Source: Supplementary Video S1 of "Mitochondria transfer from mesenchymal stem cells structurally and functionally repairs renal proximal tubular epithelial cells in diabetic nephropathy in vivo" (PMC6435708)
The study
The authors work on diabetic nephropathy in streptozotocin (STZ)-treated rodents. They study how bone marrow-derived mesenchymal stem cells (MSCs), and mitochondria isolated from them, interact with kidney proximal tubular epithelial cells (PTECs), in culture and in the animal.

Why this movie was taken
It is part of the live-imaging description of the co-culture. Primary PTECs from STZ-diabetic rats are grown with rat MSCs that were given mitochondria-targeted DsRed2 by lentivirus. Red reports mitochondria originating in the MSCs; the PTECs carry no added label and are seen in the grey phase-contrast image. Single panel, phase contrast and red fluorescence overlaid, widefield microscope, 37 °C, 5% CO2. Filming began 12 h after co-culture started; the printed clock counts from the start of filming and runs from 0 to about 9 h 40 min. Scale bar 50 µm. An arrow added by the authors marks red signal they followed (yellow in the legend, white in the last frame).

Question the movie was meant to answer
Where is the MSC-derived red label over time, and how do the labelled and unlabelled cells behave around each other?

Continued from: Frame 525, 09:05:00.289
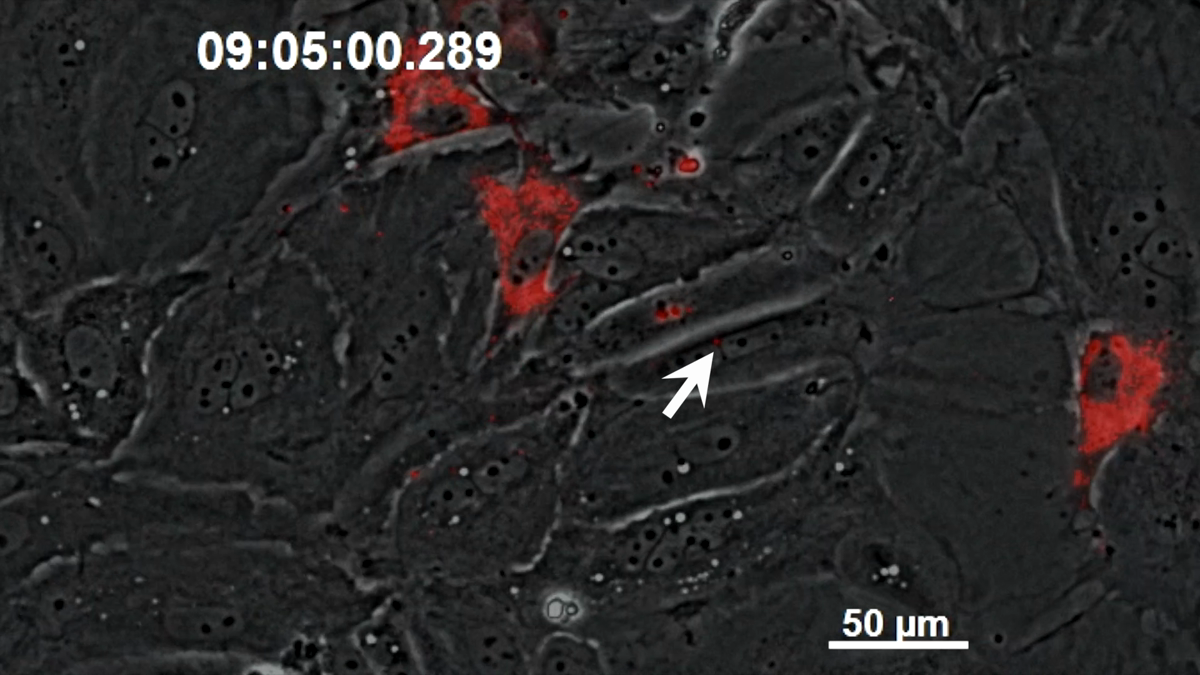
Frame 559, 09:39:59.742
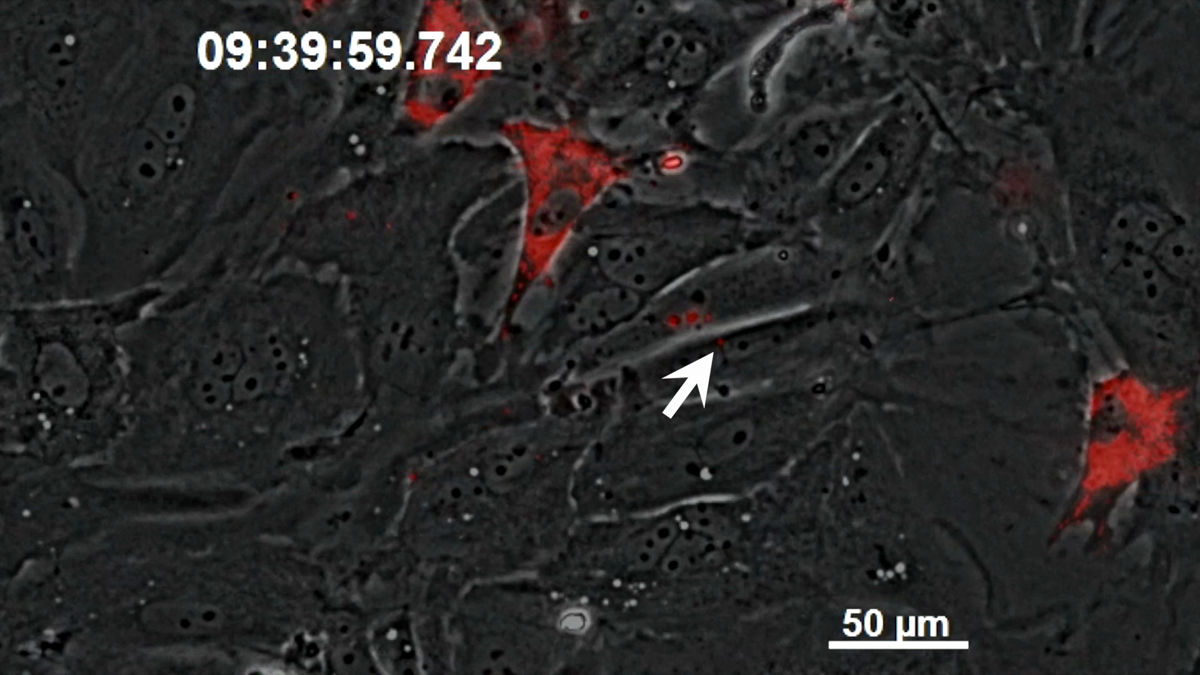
By the end of filming, MSC-derived label has moved beside unlabelled cells but has not spread through any of them. The arrowed dot stays compact near its presumed host's nucleus with almost steady DsRed2, favouring a stable internalised remnant or adherent debris over breakdown within minutes. The smaller punctum that split from it can no longer be seen after about 9:15. Across the border, the clumps resolve into two or three round spots, more like vesicles than a network.

The lower MSC's nucleus advances about 15 µm. From about 9:20 its side corner reaches the specks of the older vesicle cluster, while the round body moves about 6 µm toward it; some 12 µm still separates them. Recovery of its own material is possible but invisible, since both carry DsRed2. Its rear tapers into a beaded tail, possibly the next source of fragments. The lower paired cell nearly touches its front until about 9:30, then withdraws.

The upper MSC refills its leading protrusion with mitochondria and forks it, so calling it unstable was premature. A blurred labelled body, probably floating, appears above it by 9:40.

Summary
MSCs crawl among diabetic PTECs, carrying DsRed2-labelled mitochondria through bodies and processes that they repeatedly extend and retract. At the start, one MSC's long process passes another MSC; from about 0:30 it recoils, and by 1:20 its owner has migrated off, leaving DsRed2 in stranded processes. These bead, break and lose visible connection to the MSC by 2:45, probably because rear contraction overcame anchored adhesions. Returns toward the trail at 3:20 and 4:25 restore no clear contact, although the same MSC nearly meets trail beads around 7:15 and reaches the older vesicle cluster from 9:20. An unlabelled cell divides its chromosomes at 0:55-1:20.

The shed material becomes several packets with different movements, probably carried by different neighbours. The arrowed packet reaches an unlabelled cell's edge by 5:15, moves in beside its nucleus mainly at 5:50-6:00 and apparently travels with that cell by 6:40. It then shrinks, splits into two puncta by 7:30, and one of these fades after moving about 25 µm away; the other remains as a dot at 9:40. Other packets round up without forming networks, while the MSCs keep migrating and the lower one leaves further specks.

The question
The movie answers this partly. Most DsRed2 stays inside motile MSCs; a small fraction is left in torn processes (1:20-2:45), and compact packets come to lie beside unlabelled cells (5:15-9:40). The unlabelled cells mostly stay spread around the migrating MSCs, and one appears to carry the arrowed packet. Its inward movement around 6:00 and shared displacement by 6:40 fit uptake of shed material better than delivery through a nanotube. Widefield cannot exclude attachment to the surface or pushing by a neighbour. From 6:10 to 9:40 the packet loses about 87% of its DsRed2, while the clumps across the border lose only about 10% and the MSCs stay equally bright. The loss is therefore not general bleaching or focus drift. No unlabelled cell gains a DsRed2 network, so integration, function and benefit are not shown. The paper's second movie opens on this same field shortly afterwards and follows those clumps for about 24 h: they remain a few compact spots. Transfer before filming also remains possible.

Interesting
Migrating MSCs shed mitochondria from their rear (0:55-2:45, again 7:50-9:05). In other cells, mitocytosis discards damaged mitochondria through migrasomes, which other cells can take up [PMC12226421]; here simple tearing is equally plausible. I am confident of shedding, not mechanism. Test with TSPAN4 labelling, a membrane-potential dye and myosin inhibition.

Shed DsRed2 becomes round or rim-like (3:35, 7:14), and two neighbouring packets have different fates: one dwindles, the other persists. Lysosomal processing is possible, with moderate-to-low confidence. Red fluorescent proteins can resist lysosomal degradation [PMC9385206], and in amniotic epithelial cells mitochondria-targeted DsRed formed non-mitochondrial aggregates in about half the cells; the related mCherry aggregates were mostly lysosomal [PMC9674635]. Those authors warn that released aggregates could be taken up and mistaken for mitochondria. A lasting dot need not be an intact mitochondrion. Test with LAMP1, confocal z-stacks, a second mitochondrial marker, a pH-sensitive reporter and correlative electron microscopy.

Two spread cells carry weak DsRed2 from the first frame and never clearly brighten. They could be low-expressing MSCs or PTECs labelled during the unfilmed 12 h; I cannot choose. Independently labelled PTECs or sex-mismatched donor cells with Y-chromosome FISH would identify them, and filming from plating would show when label appeared.

